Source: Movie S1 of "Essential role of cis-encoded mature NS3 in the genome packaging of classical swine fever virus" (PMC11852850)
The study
The authors ask which viral proteins are needed to package the CSFV RNA genome into particles. They put a helper virus and a shortened viral RNA (a "DI" subgenome) into SK-6 pig kidney cells together, and test whether the helper supplies what the DI lacks. The DI can replicate but has no genes for the structural proteins, so it cannot make particles alone.

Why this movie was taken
It is the wild-type combination, for comparison with movies of mutant viruses. Naïve SK-6 cells received filtered supernatant from cells co-transfected with wild-type CSFV (unlabelled helper) and CSFV-DI-mCherry (no NS3 mutation). Single panel: bright field in grey, overlaid with mCherry in red, which reports cells expressing the DI; helper virus alone is not visible. Cells were checked for fluorescence at 12 h after infection; images were taken every 15 min over days and played at 3 time points per second. The exact start time and scale are not given.

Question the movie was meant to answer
Does red signal appear in the cell layer, when and where, how does its distribution change over time, and what happens to the cells?

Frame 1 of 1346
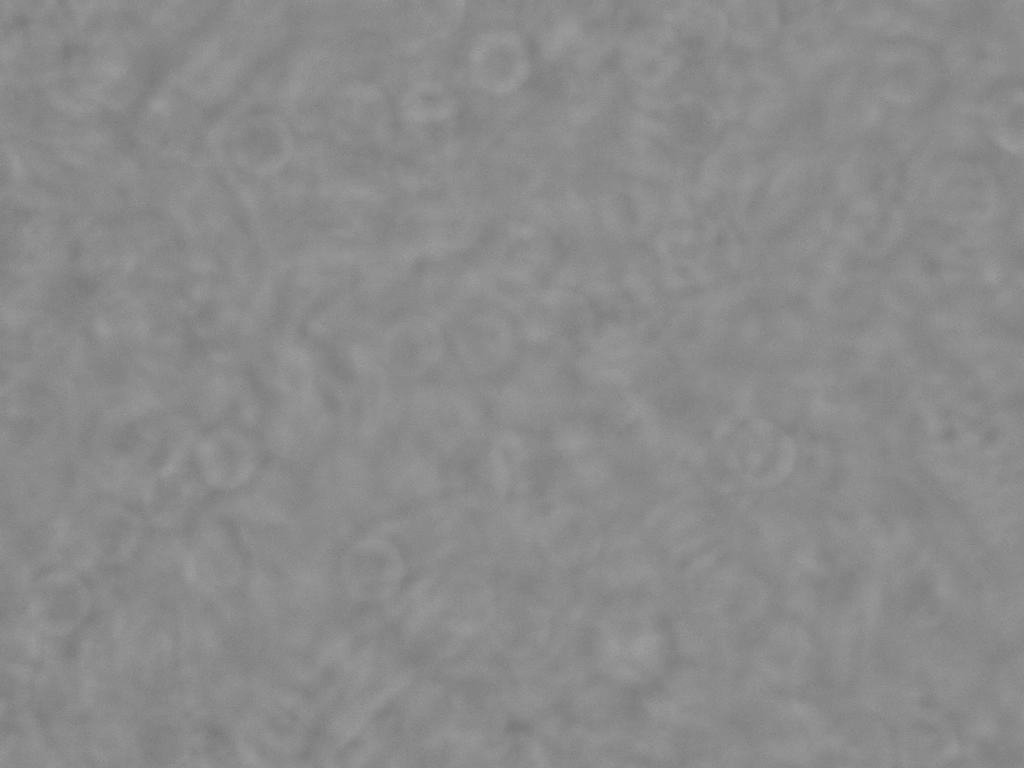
The SK-6 pig kidney cells form a closed layer of hosts, and the experiment asks whether a defective viral RNA can reach them inside particles. CSFV is a positive-strand RNA virus: its genome is translated in the cytoplasm into one polyprotein, whose non-structural proteins copy the RNA while core and the envelope glycoproteins build the particle. The DI subgenome keeps the copying machinery but lacks the structural genes, so only a helper genome in the same producer cell can package it. Because these naïve cells received filtered supernatant, mCherry here should mean that a packaged DI entered, was translated and replicated. Further spread would require helper in the same cell; a cell with DI alone should glow but release nothing.

At this moment no cell shows detectable mCherry. The field is well out of focus, so a faint cell could be missed; particles may also already be inside cells before reporter accumulates, and helper-only infection is invisible. The layer looks continuous, with scattered rounded cells on or within it, probably dividing or loosely attached. Nothing suggests widespread damage yet. In other work, ordinary CSFV does not kill cultured cells, whereas CSFV DI subgenomes, which make much free NS3, are cytopathogenic (PMC8310069), so DI spread could itself harm the layer.

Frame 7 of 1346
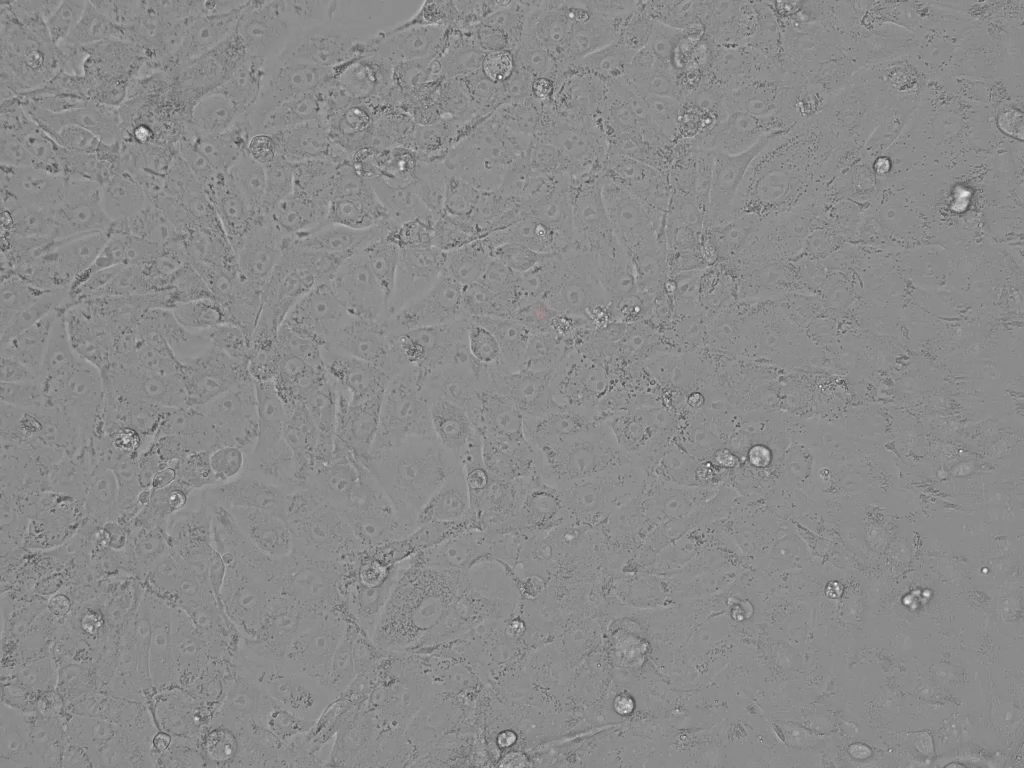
One cell near the middle of the layer may now be expressing the DI: a faint patch of mCherry lies beside a small cluster of granular, rounded cells. If real, a packaged DI has entered, been translated and replicated enough for reporter to accumulate. It cannot be called a new switch-on, because sharper focus could have revealed a weak signal that was blurred before, and autofluorescence from dying cells nearby remains possible. Persistence and brightening would settle it; so far no cluster of positive neighbours suggests spread.

The SK-6 cells are mostly flat and well spread, with clear nuclei and nucleoli and with granules, probably vesicles or lipid droplets, around many nuclei. A minority are round and bright; several are shrunken and granular, so probably dying or detached rather than dividing, which refines my first reading. They are scattered across mCherry-negative areas, so they cannot be tied to DI expression, though invisible helper infection is not excluded.

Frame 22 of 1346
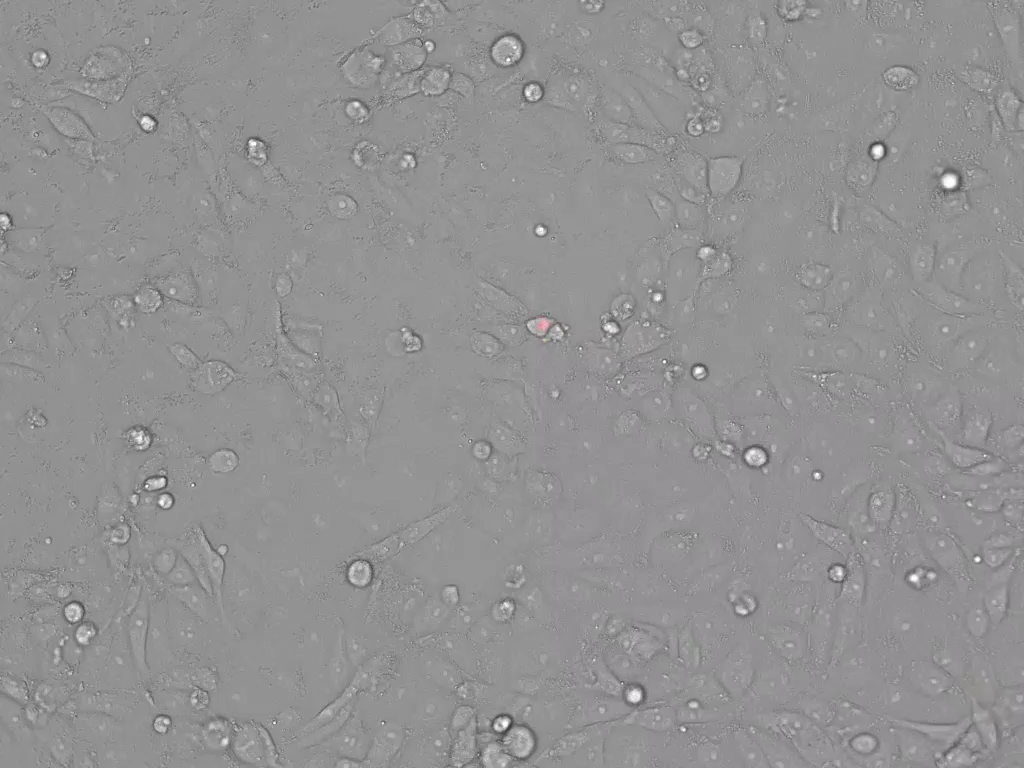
One SK-6 cell is now convincingly expressing the DI. The faint mCherry patch beside the granular cluster has persisted and brightened, even between moments of similar focus, so reporter is probably accumulating as the DI RNA is copied and translated. This makes my earlier autofluorescence concern much less likely, since the shrunken granular cells elsewhere, and the one touching this cell, stay dark.

The positive cell has also become a compact, refractile, lemon-shaped body. Its contraction may concentrate mCherry and add to the brightening. It could be rounding for division, loosening or becoming stressed; one cell cannot link this shape to infection. The reporter fills mainly one side, perhaps the thicker cytoplasm.

No neighbour has switched on, so the system still looks like a single founder infection, without visible spread. The pale tint over one quadrant ignores cell borders and is background, not DI expression. The rest of the layer remains attached, with scattered rounded cells as before.

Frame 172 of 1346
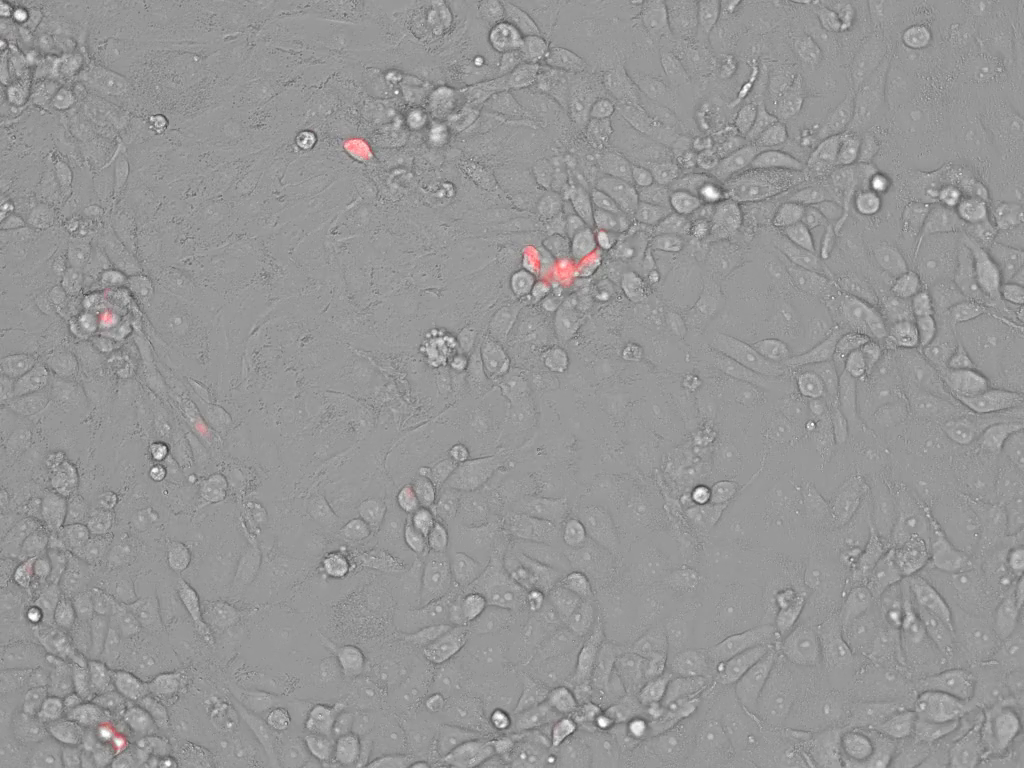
The DI is now being expressed at several separate sites, so the layer no longer looks like a single founder infection. The founder cell first brightened alone. About 6 h into the recording mCherry appeared in two distant cells, and roughly 2 h later in cells flanking the founder. Further weak foci became visible just as focus moved toward the flat layer, so they may have been positive earlier and the apparent synchrony is partly optical. The distant cells may be late starters from the original supernatant or targets of progeny diffusing through the medium.

The flanking cells are better evidence for local spread. They began dim and brightened, whereas daughters of the bright founder should inherit mCherry at once. If they are new infections, the founder probably carries helper too, because DI alone cannot make particles. One limb could still be a process of the founder itself.

The founder stayed compact and round for hours, perched as if loosening from the layer, then became irregular while still bright. Its broad, hazy outline afterwards comes with a focus change, so spreading is not established. One weak lower focus has faded, though focus also changed. The SK-6 cells look more crowded and clustered, without general loss.

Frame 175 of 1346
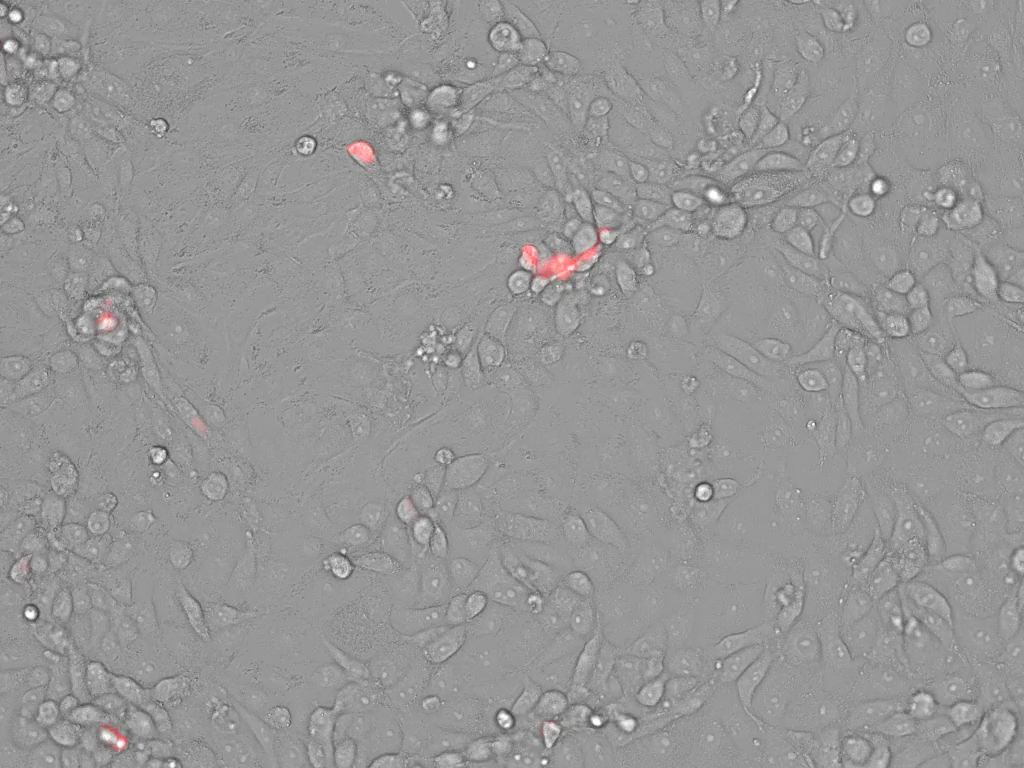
The DI-expressing population did not visibly grow over this short step, probably about one imaging interval. The founder and its flanking cells, the lone bright cell and the weaker distant foci all persist, and no clearly new cell has switched on. That fits the hours a new infection needs for entry, RNA copying and mCherry maturation.

Around the founder, mCherry now runs more continuously into one flanking arm, so this may be a founder process or tightly packed positive cells; it is not secure evidence of new spread. The lone cell has become more dome-shaped while staying bright, so it remains intact.

An mCherry-negative blebbing cell nearby has loosened into fragments, consistent with apoptosis, though helper-only infection cannot be excluded.

A correction: several positive cells leave the same side unlabelled, so the one-sided reporter I attributed to thicker cytoplasm is probably partly an overlay offset.

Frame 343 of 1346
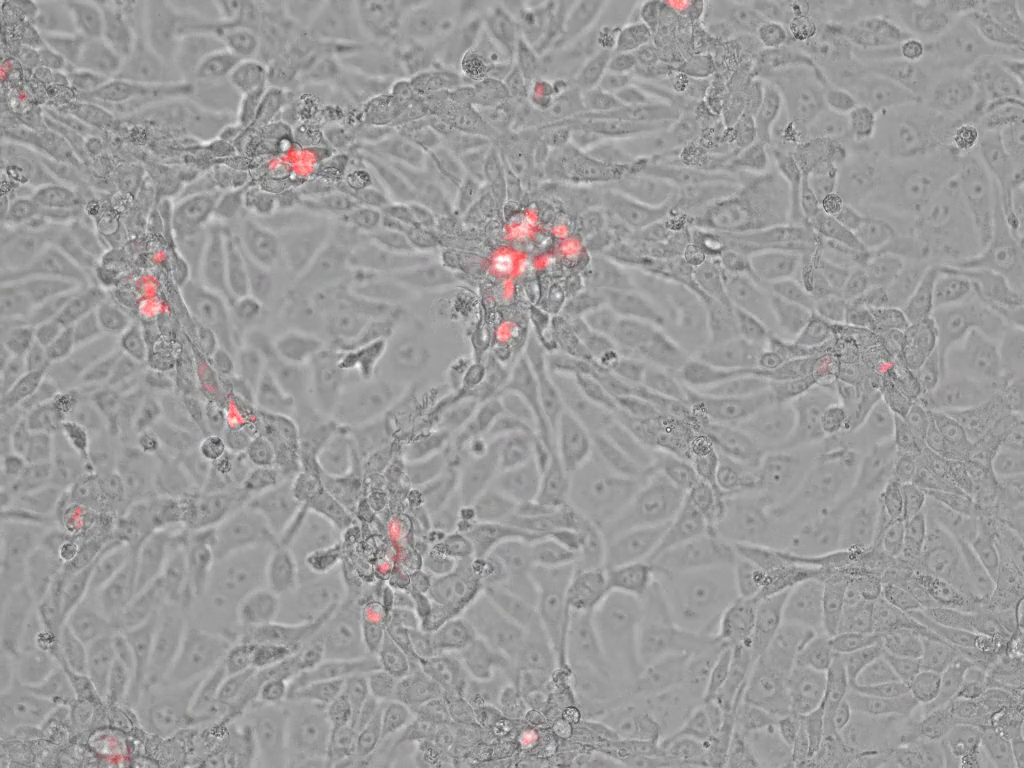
The DI is now spreading mainly as small local foci, probably because infected cells release particles that reach their nearest neighbours. Below the founder, a spindle-shaped SK-6 cell switched on faintly, then brightened and rounded. That favours a new infection over a daughter inheriting reporter, and suggests helper is supplying structural proteins nearby. The founder's continuous mCherry has resolved into several rounded positive cells, so the earlier "process" was at least partly packed cells. The lone bright cell also became a clump, though division could explain that.

New foci appeared farther away, including weak late ones, perhaps seeded through the medium or by moving cells. Most cells stay negative; helper-only cells may resist later DI entry, but that is a guess.

The SK-6 cells have gathered into cords and mounds, leaving broad, flat cells between. Positive cells lie mostly in these crowded sites, where contact may aid spread. One elongated positive cell brightened, then contracted into an angular body, perhaps dying; dark granular cells are mostly negative, so death is not clearly tied to DI.

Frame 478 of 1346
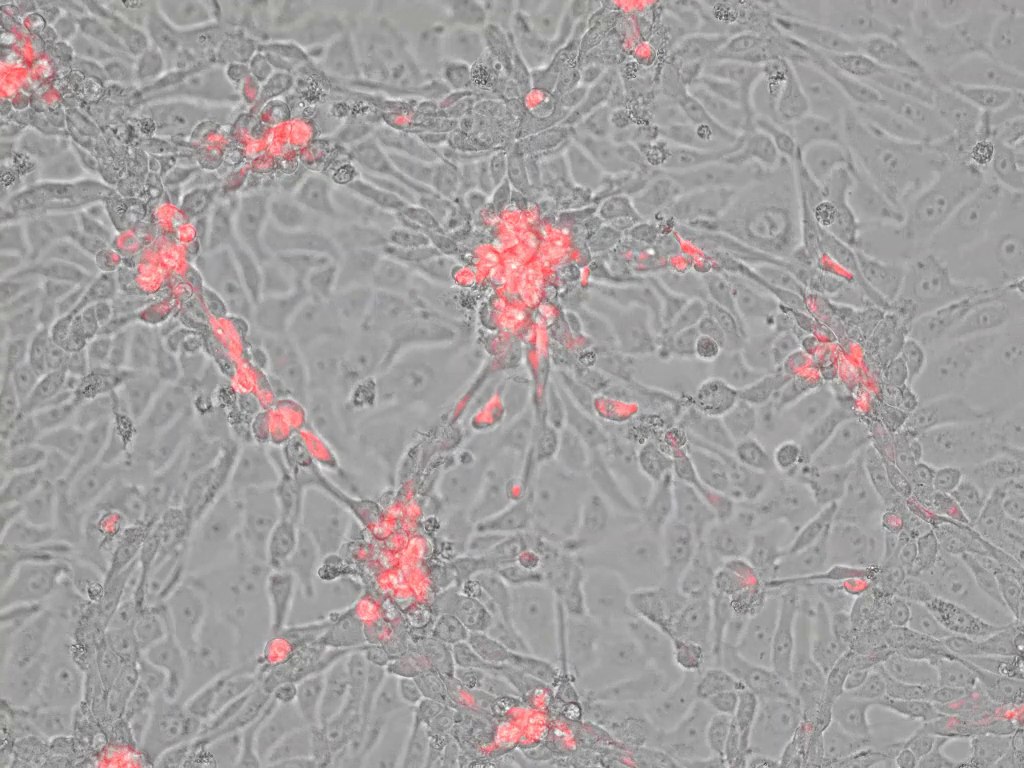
The DI has entered a faster phase of spread: dark or faint SK-6 cells around several separate foci, including the founder's, switch on within the same period, mostly late in the interval. This is probably a second wave from earlier progeny, since cells lighting up now must have been infected hours before. Along the cord below the left focus, cells become positive one after another, dim first and then bright. That favours cell-to-cell infection over division, and implies helper is still supplying structural proteins. Clumping adds to the apparent density of the foci.

Isolated elongated cells have also become positive, so particles or moving infected cells reach beyond contact range. Broad, flat cells remain mostly negative; they may meet less virus or express the DI less well. Recruitment of so many dark neighbours weakens my guess that helper-only infection blocks DI entry, at least near foci.

A correction: the angular positive cell was probably not dying, because it rounded and stayed bright. Positive cells persist and the layer shows no general loss, so spread does not visibly require lysis.

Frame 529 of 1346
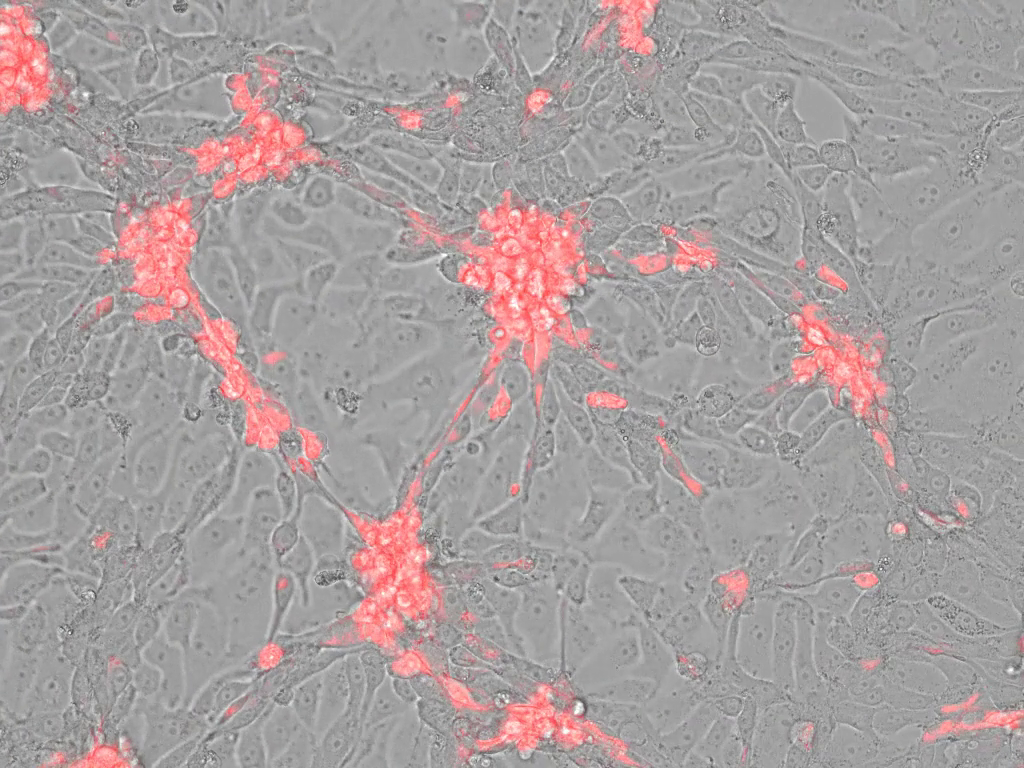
The DI-positive foci are being linked into a network, as cells in the cords between them come up to visible expression. The elongated SK-6 cells joining the founder's cluster to the one below brighten in place, from faint to nearly continuous mCherry, and the bridge toward the upper-left focus follows later. They were probably infected earlier and are now accumulating reporter from replicating DI RNA. Cords may favour transfer between touching cells, though crowding also makes them look brighter.

A small body among the broad, flat cells and a spindle cell beyond the founder also brighten gradually, so spread is not confined to clusters. Most flat cells remain negative.

The positive area doubles in under 3 h, from about 5% to 11% of the field, and its growth steepens steadily through the second half of the interval. That is a continuous acceleration, as expected when many cells infected in an earlier round cross the detection threshold together. A slight refocus near the end sharpens the cells but does not account for the rise, which was already under way.

Bright foci persist as packed, rounded cells. A few smooth, possibly cell-free patches appear, but there is no widespread loss.

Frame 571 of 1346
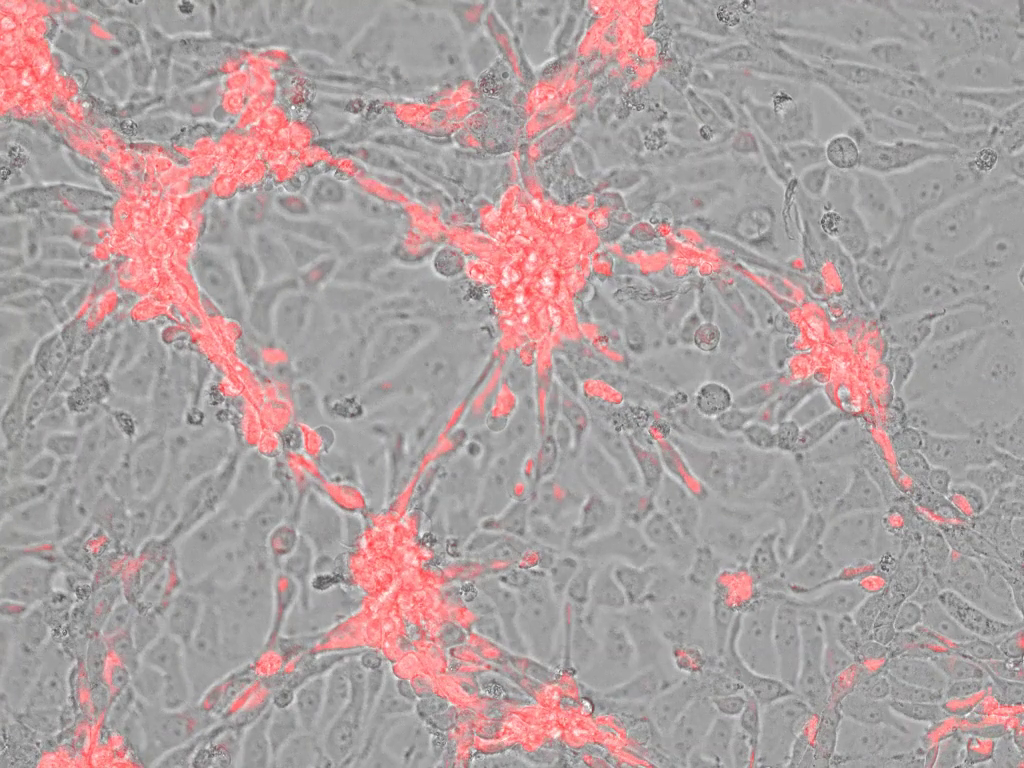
The DI-positive foci are merging into a continuous network, mainly because dim cells between them keep accumulating reporter. Between the upper-left foci, SK-6 cells that were dark or faint fill in steadily until the clusters join, and the cord to the founder's cluster changes from patchy to nearly continuous. A new positive bridge also links the founder toward the top focus. The positive area grows from about 11% to 18% of the field in little more than 2 h, fastest at first and slowing toward the end, which continues the acceleration just seen and suggests that the receptive cells in the cords are being used up.

A few cells among the flat ones inside the ring of cords become faintly positive and stay so, and distant cells toward the lower edge brighten. Flat cells are therefore perhaps late or weak expressers rather than refractory, but most remain negative.

Several mCherry-negative bodies swell into smooth or granular spheres, probably dying cells losing volume control. Their cause is unknown, since helper-only infection is invisible. The brightest clusters remain intact, so spread still shows no need for widespread lysis.

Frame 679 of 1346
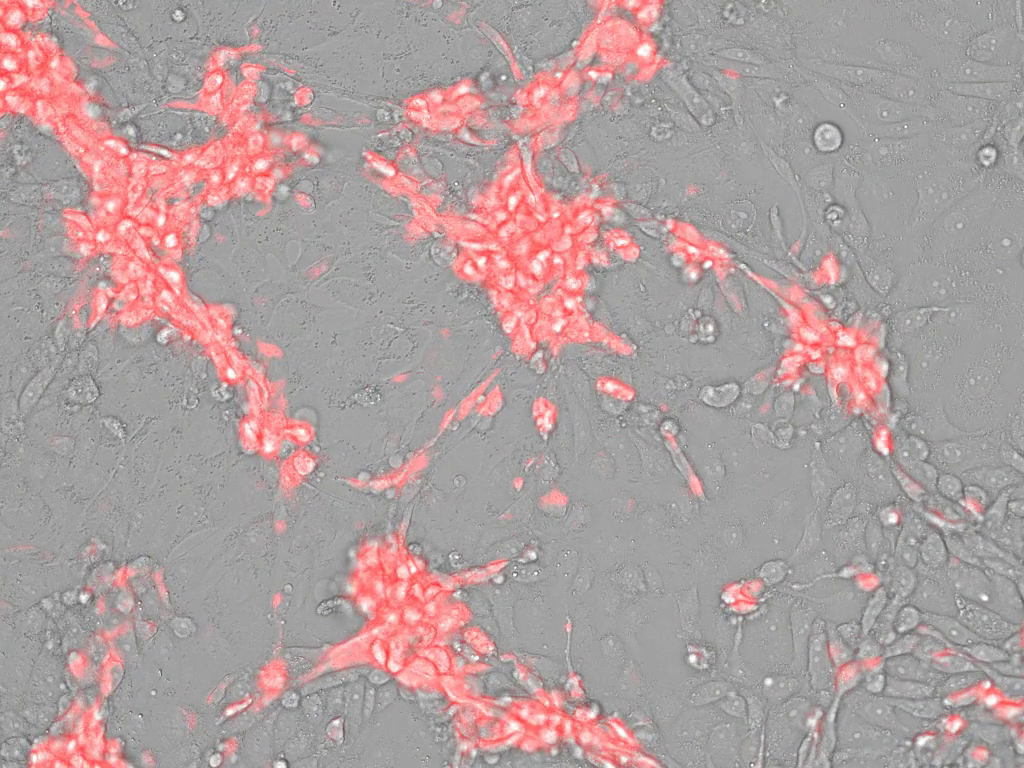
The DI-positive network is now breaking apart mechanically, while new spread has largely stalled. The left cord lets go of the lower focus first; the founder's cord then peels off the same focus over the next couple of hours, its tip held for a time by thin strands. The bridge from the upper-left focus to the founder's cluster thins and separates later. The freed ends stay brightly positive, and the left cord draws back into rounded cells. This fits contractile cells pulling on cords until weak adhesions fail, rather than loss of DI expression. Whether infection weakens the adhesions is unknown.

The main clusters persist, and only scattered cells, such as one below the founder, brighten. Positive area creeps up only from about 18% to 21% of the field in roughly 6 h, most of it early. Most flat cells remain negative, but a pause of a few hours is too short to show that they resist infection. Their outlines fade because focus moves away; when it briefly returns the cells inside the ring are still there.

One swollen negative cell collapses into an irregular body, supporting death, but positive clusters show no general lysis. The continuous network was therefore a transient state.

